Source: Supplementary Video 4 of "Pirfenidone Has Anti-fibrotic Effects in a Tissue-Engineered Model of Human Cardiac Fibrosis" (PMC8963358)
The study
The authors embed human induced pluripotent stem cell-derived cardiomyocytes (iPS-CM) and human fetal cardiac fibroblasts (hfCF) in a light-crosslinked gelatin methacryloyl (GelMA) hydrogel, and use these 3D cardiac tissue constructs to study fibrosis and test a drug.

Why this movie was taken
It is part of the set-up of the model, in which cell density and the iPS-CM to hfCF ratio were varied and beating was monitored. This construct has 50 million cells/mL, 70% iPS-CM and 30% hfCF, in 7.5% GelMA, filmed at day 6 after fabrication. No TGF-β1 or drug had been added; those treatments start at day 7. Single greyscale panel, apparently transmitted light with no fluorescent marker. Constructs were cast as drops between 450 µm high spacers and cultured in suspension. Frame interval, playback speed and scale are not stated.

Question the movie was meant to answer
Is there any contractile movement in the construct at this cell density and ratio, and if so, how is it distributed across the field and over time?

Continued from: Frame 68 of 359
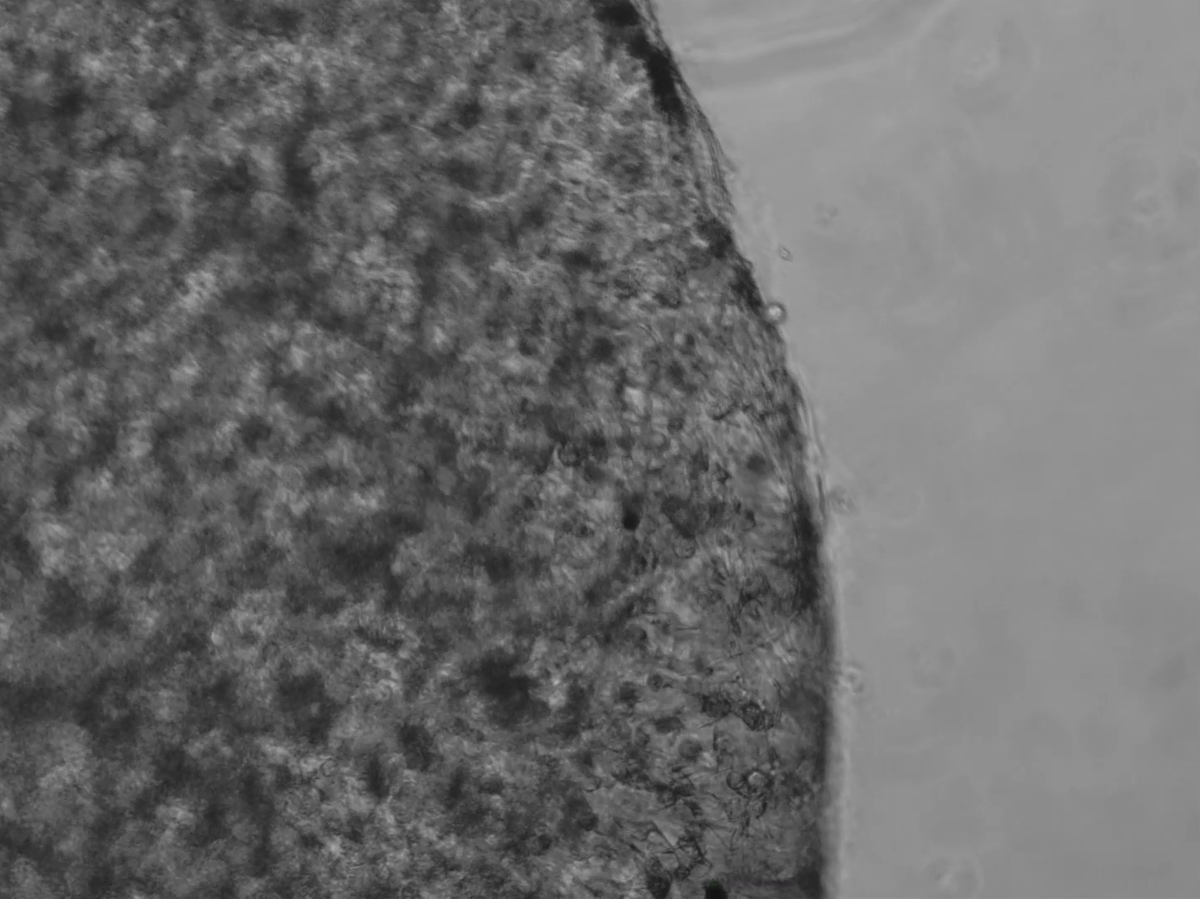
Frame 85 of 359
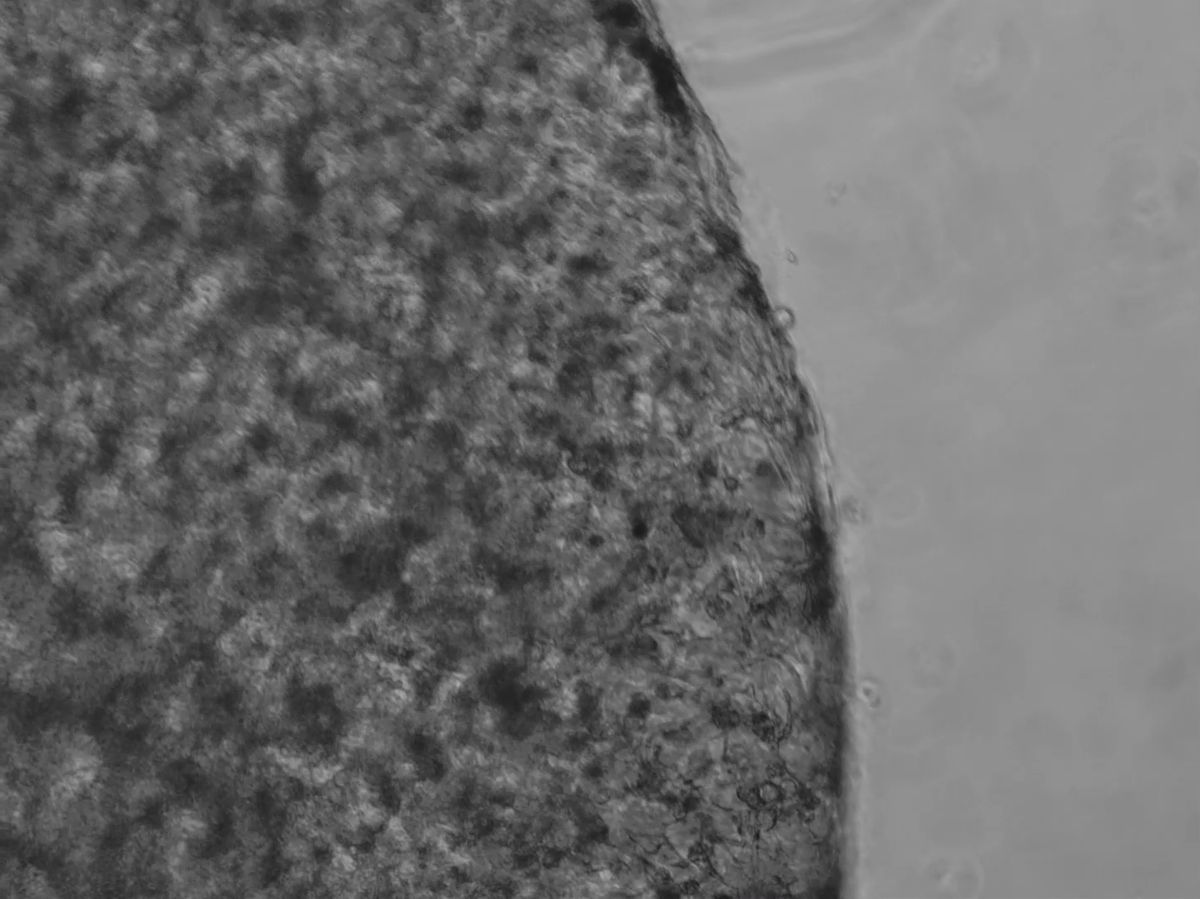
The construct begins a fourth outward swing after another quiet hold, so its cardiomyocytes are most likely still beating spontaneously at a fairly steady rate. Its tissue finishes a small inward settling, is innermost near frame 75, starts out by frame 78 and gains distance in growing steps to the current frame. Swing onsets have recurred every 25 or so frames, as expected if a pacemaking group repeatedly depolarizes and triggers a calcium-driven twitch. The hold would then be diastole, although outward recoil is still possible.

The lower rim moves about 1.3 times as far as the dark cell inside it, and the deeper interior at that level keeps pace with the dark cell. Rim and deep tissue depart together at this sampling, which fits gap-junction coupling but also passive pull through GelMA.

As the margin moves out, rounded cells previously hidden beside the dark cell become distinct. The same ones appeared at the previous outward peak, so each beat brings this tissue through the focal plane in a repeatable way, by tilt or out-of-plane bulging.

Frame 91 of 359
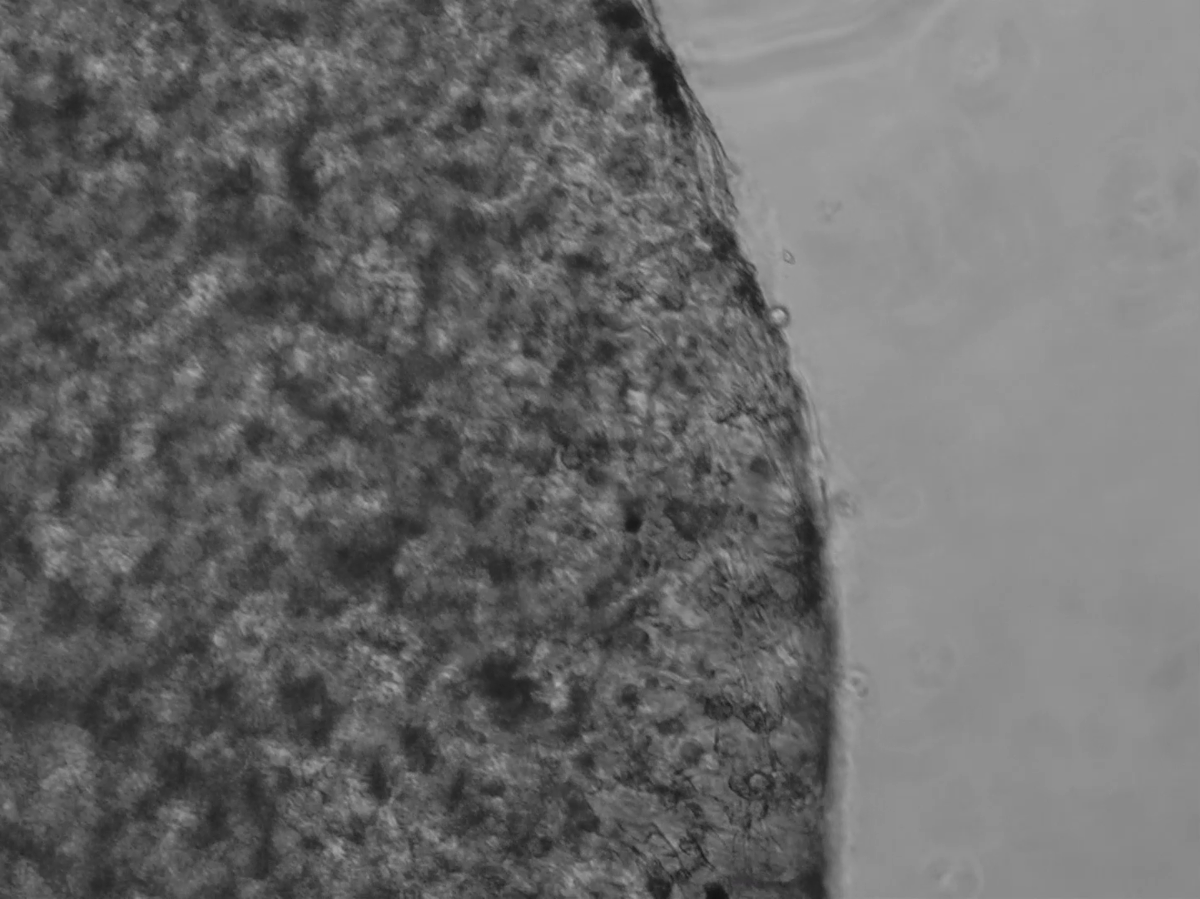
The construct reverses its fourth outward swing and pulls its margin back in, near the time expected from the earlier beats, so the cardiomyocytes remain best explained as a spontaneously paced, coupled network. The return is staggered. Deep and marginal tissue at the lower level is already coming back by frame 88, whereas tissue at the upper level, rim and interior alike, first swings a little farther out and only then follows. The largest step comes at the current frame, although holding each camera image for several frames exaggerates its abruptness.

The lower rim and ring-shaped cells inside it travel inward and along the margin toward the upper rim, bringing dark cells into view from below. The dark marginal cell covers about three-quarters of the rim's distance and the deep interior at that level about two-thirds. Most of the field is thus carried as a block, probably through shared GelMA and cell contacts, with a little extra travel at the rim.

A brief outward turnaround could be sustained contraction before relaxation, but this return could equally be an active inward twitch. The active direction remains unresolved.

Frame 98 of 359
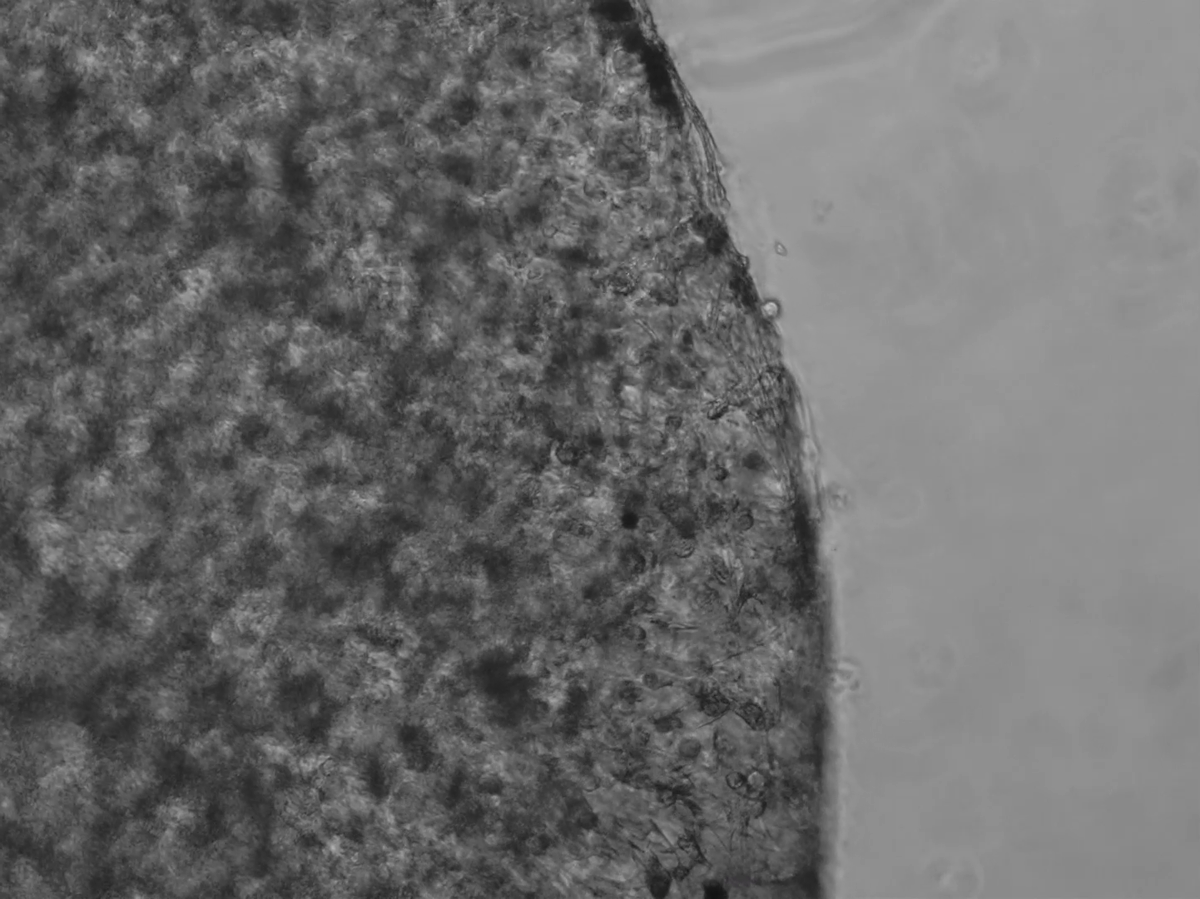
The construct is finishing its fourth inward stroke and settling, much as it did after the second, so the cardiomyocyte network repeats the shape of its beat as well as its timing. The rim and its attached round cell move mostly early in the interval, then slow to a creep. Relaxing sarcomeres and viscous GelMA recoil would give this taper, but so would shortening that meets rising resistance.

The dark marginal cell stops sooner and travels less than half as far as the attached cell. That difference follows level along the construct rather than depth: the upper rim and the deep tissue beside it both draw in about twice as far as deep tissue at the lower level, which had nearly finished its return. Deep and marginal tissue at one level therefore settle together, apart from a little extra travel at the rim.

As the tissue slows, thin elongated cells become distinct beneath the rim, many lying along it. They are probably spread fibroblasts aligned by tension at the free surface. Loss of motion blur may explain their sharpening, so it is weak evidence for tilt.

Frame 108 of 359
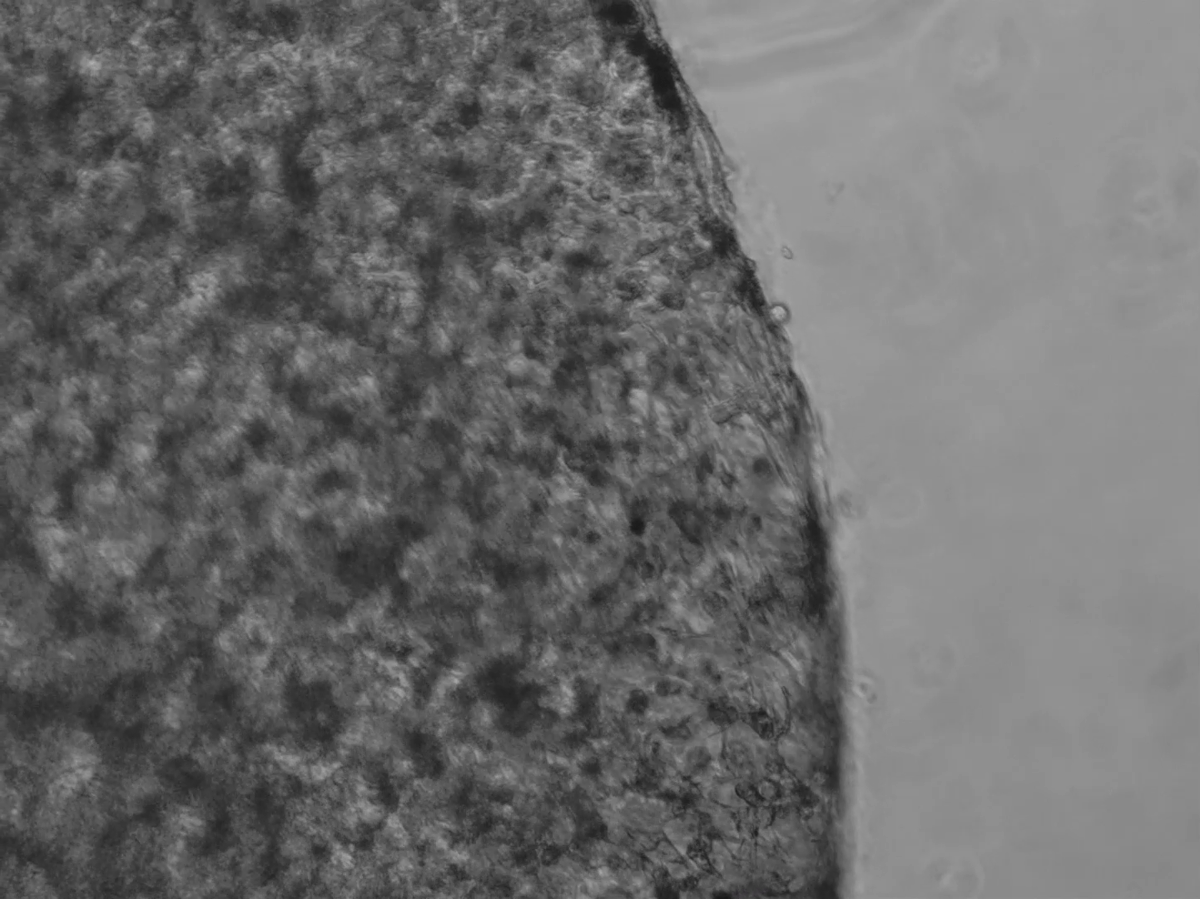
The construct starts a fifth outward swing, so its cardiomyocytes still appear to be driven by a steady internal pacemaker. The tissue moves little early in the interval, begins moving before frame 105 and is well under way at the current frame, with onset again about 25 frames after the last. In other iPS-cardiomyocytes, membrane current through HCN channels (PMC8245366) and calcium release from internal stores (PMC13466060) slowly depolarize the cell between beats until it fires; something similar probably fills this hold. Its even length, with no pacing described, argues against independent clusters taking turns to move this margin.

The lower rim moves outward and away from the upper rim, retracing the last inward stroke in reverse. It travels about 1.4–1.5 times as far as the dark cell inside it, so the outer marginal band stretches again. The deep interior at that level moves about as far as the dark cell, and the upper part of the field somewhat less so far. The motion therefore extends across the visible tissue rather than fading with depth. Whether this outward stroke is shortening elsewhere or recoil remains unresolved.

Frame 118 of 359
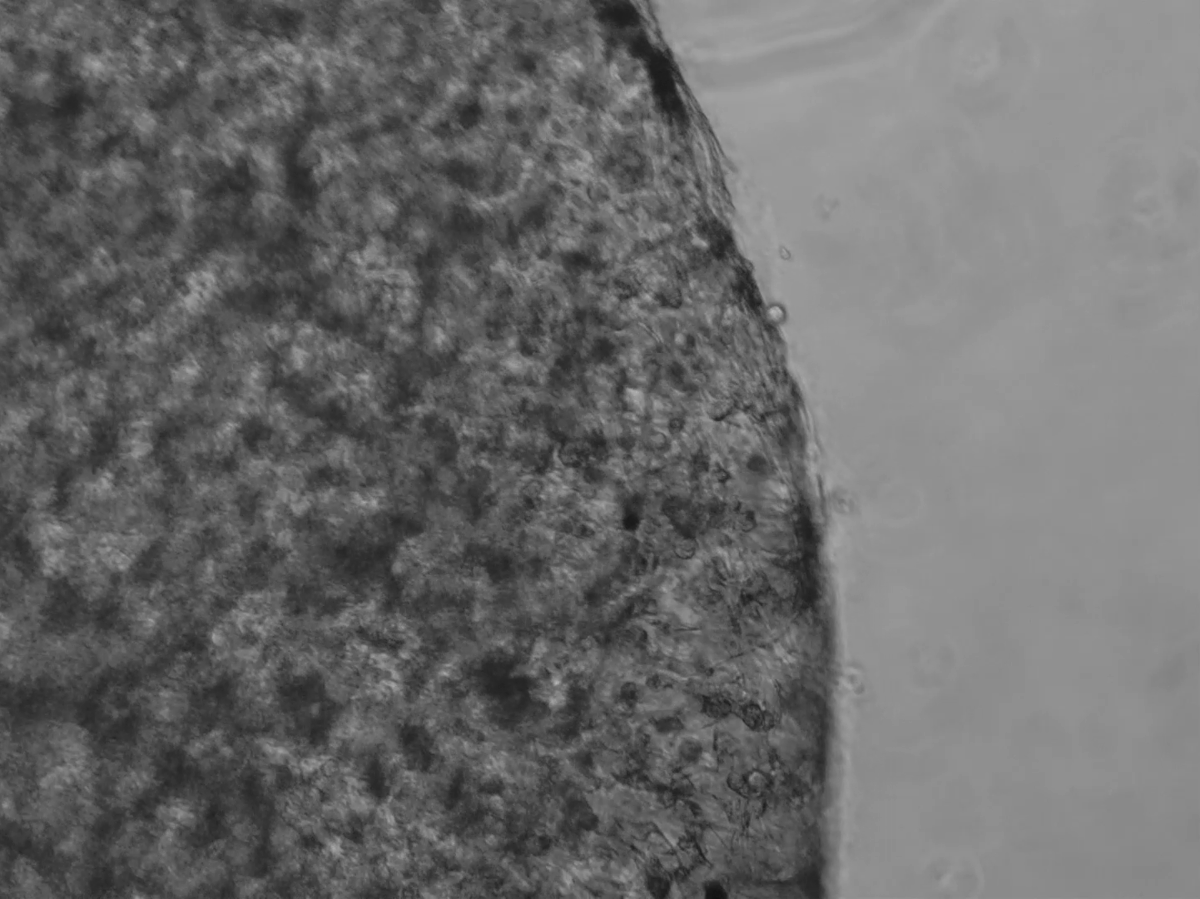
The construct completes its fifth beat: its lower margin reaches an outward turnaround near frame 111, then draws back past its frame-108 position and is still inward at the current frame. This peak again comes about 25 frames after the last, so the pacing cardiomyocytes have held their rhythm through five cycles.

Retraction does not run evenly along the edge. By frame 115 the lower rim is about halfway through its return, whereas the round cell attached higher up is only about a quarter back. Deep tissue at the round cell's level is delayed as much as the cell itself. The delay thus follows height in the image, not distance from the rim, and over the full height it amounts to roughly one camera image, so row-by-row camera readout probably produces most of it. Viscous drag or spreading excitation need not be invoked. The dark marginal cell covers about three-quarters of the lower rim's distance and deeper tissue nearly as much, so only the outer band narrows.

Marginal cells look crisper now than at frame 108 although the tissue was recently moving, so motion blur alone probably does not explain their sharpening, and some out-of-plane motion remains likely.

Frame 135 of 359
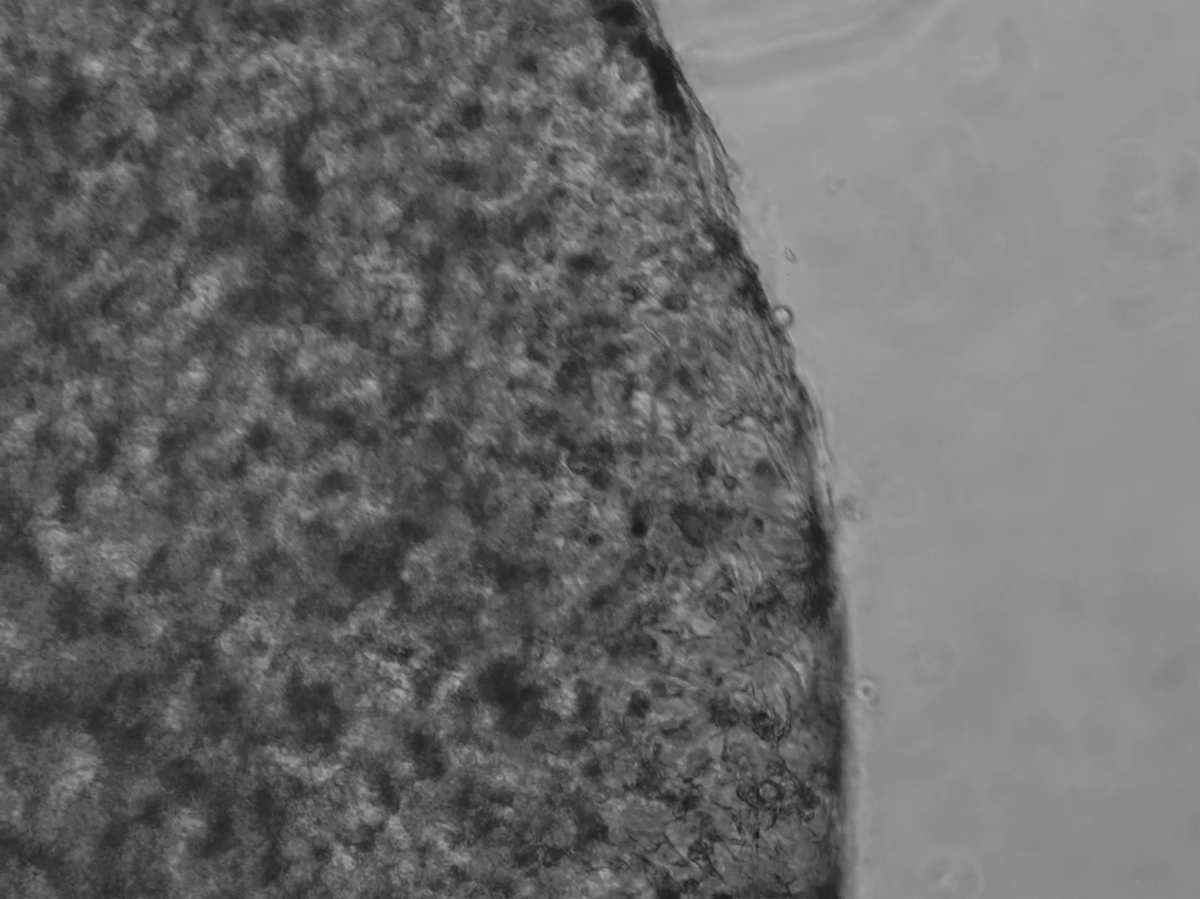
The construct launches a sixth outward swing about 25 frames after the fifth, so its cardiomyocytes probably still follow one spontaneous pacemaker. The tissue first creeps slightly inward, is innermost by about frame 125, starts outward by frame 128, has made roughly half of its excursion by frame 132 and the rest by the current frame. That gentle start fits cross-bridges building force as calcium rises, though viscoelastic recoil gathering speed could look similar.

Motion again runs outward and away from the upper rim. The lower rim travels about 1.3 times as far as the dark marginal cell, and the ring-shaped cells inside it go at least as far as the rim. A dense cell clump deeper in the lower tissue moves slightly farther than the dark cell, and still deeper tissue at that level about as far as the dark cell. Displacement does not fall off steadily with depth, so most of this tissue is carried together and only the outer band stretches outward.

The attached round cell and the deep tissue at its level have covered less net distance by now, because the upper field runs slightly later in both directions; camera readout remains the simplest explanation.

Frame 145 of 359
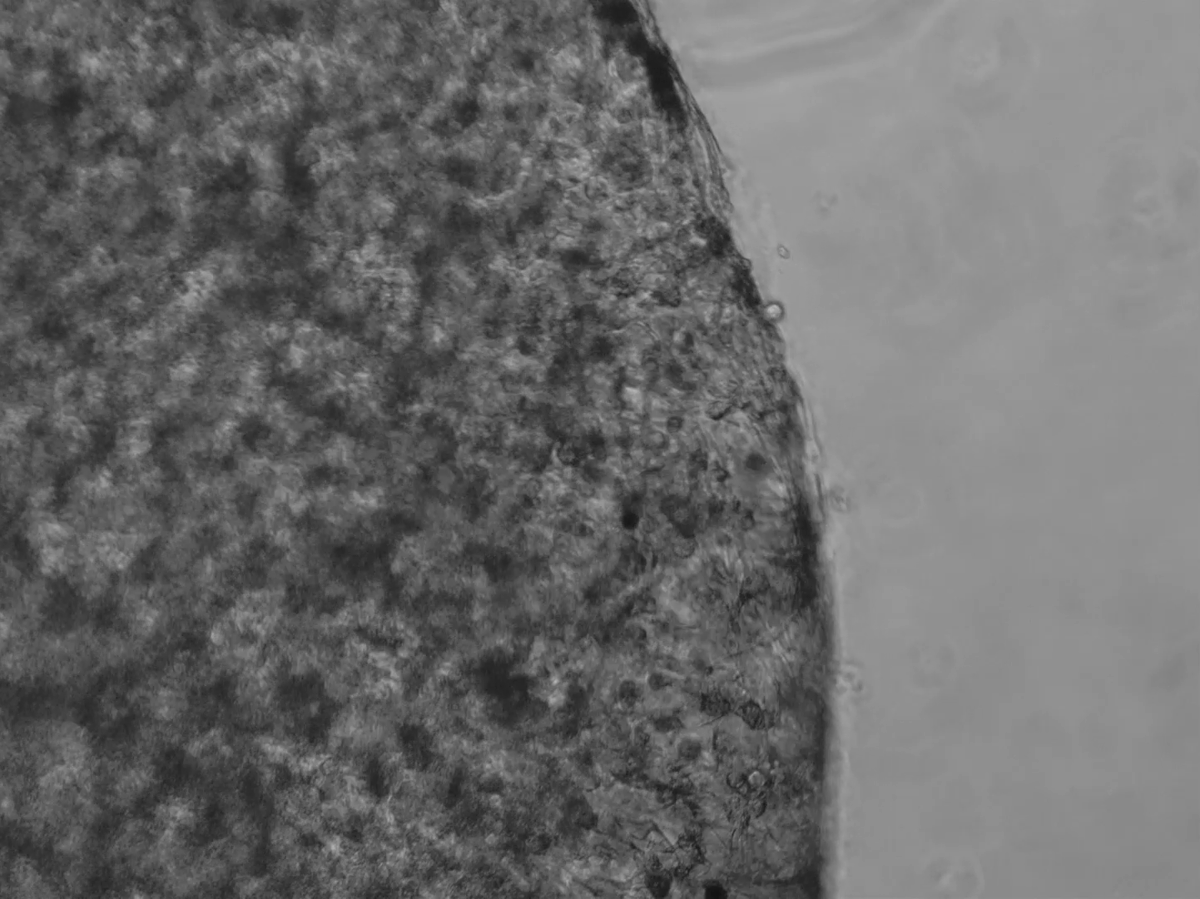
The construct finishes its sixth beat on schedule. Its margin swings somewhat farther out, is near its peak at frame 138, about 27 frames after the last one, and then retracts well inside its frame-135 position, so the cardiomyocytes' pacemaker still seems steady.

The return again runs unevenly down the field. By frame 142 the lower rim has made about two-thirds of its inward stroke and the dark marginal cell most of its own, whereas the attached round cell higher up is only about halfway. That cell also gains more outward distance than the lower rim just before the turnaround. The deep tissue at its level behaves the same way, so the stagger is again one of height in the image and probably mostly camera readout.

Total displacement is similar at the lower rim and the ring-shaped cells, and about three-quarters of that at the dark cell, the deeper clump and the interior beyond. The outer band between rim and dark cell thus narrows, by active contraction or recoil of stretched GelMA, while deeper tissue is carried almost uniformly.

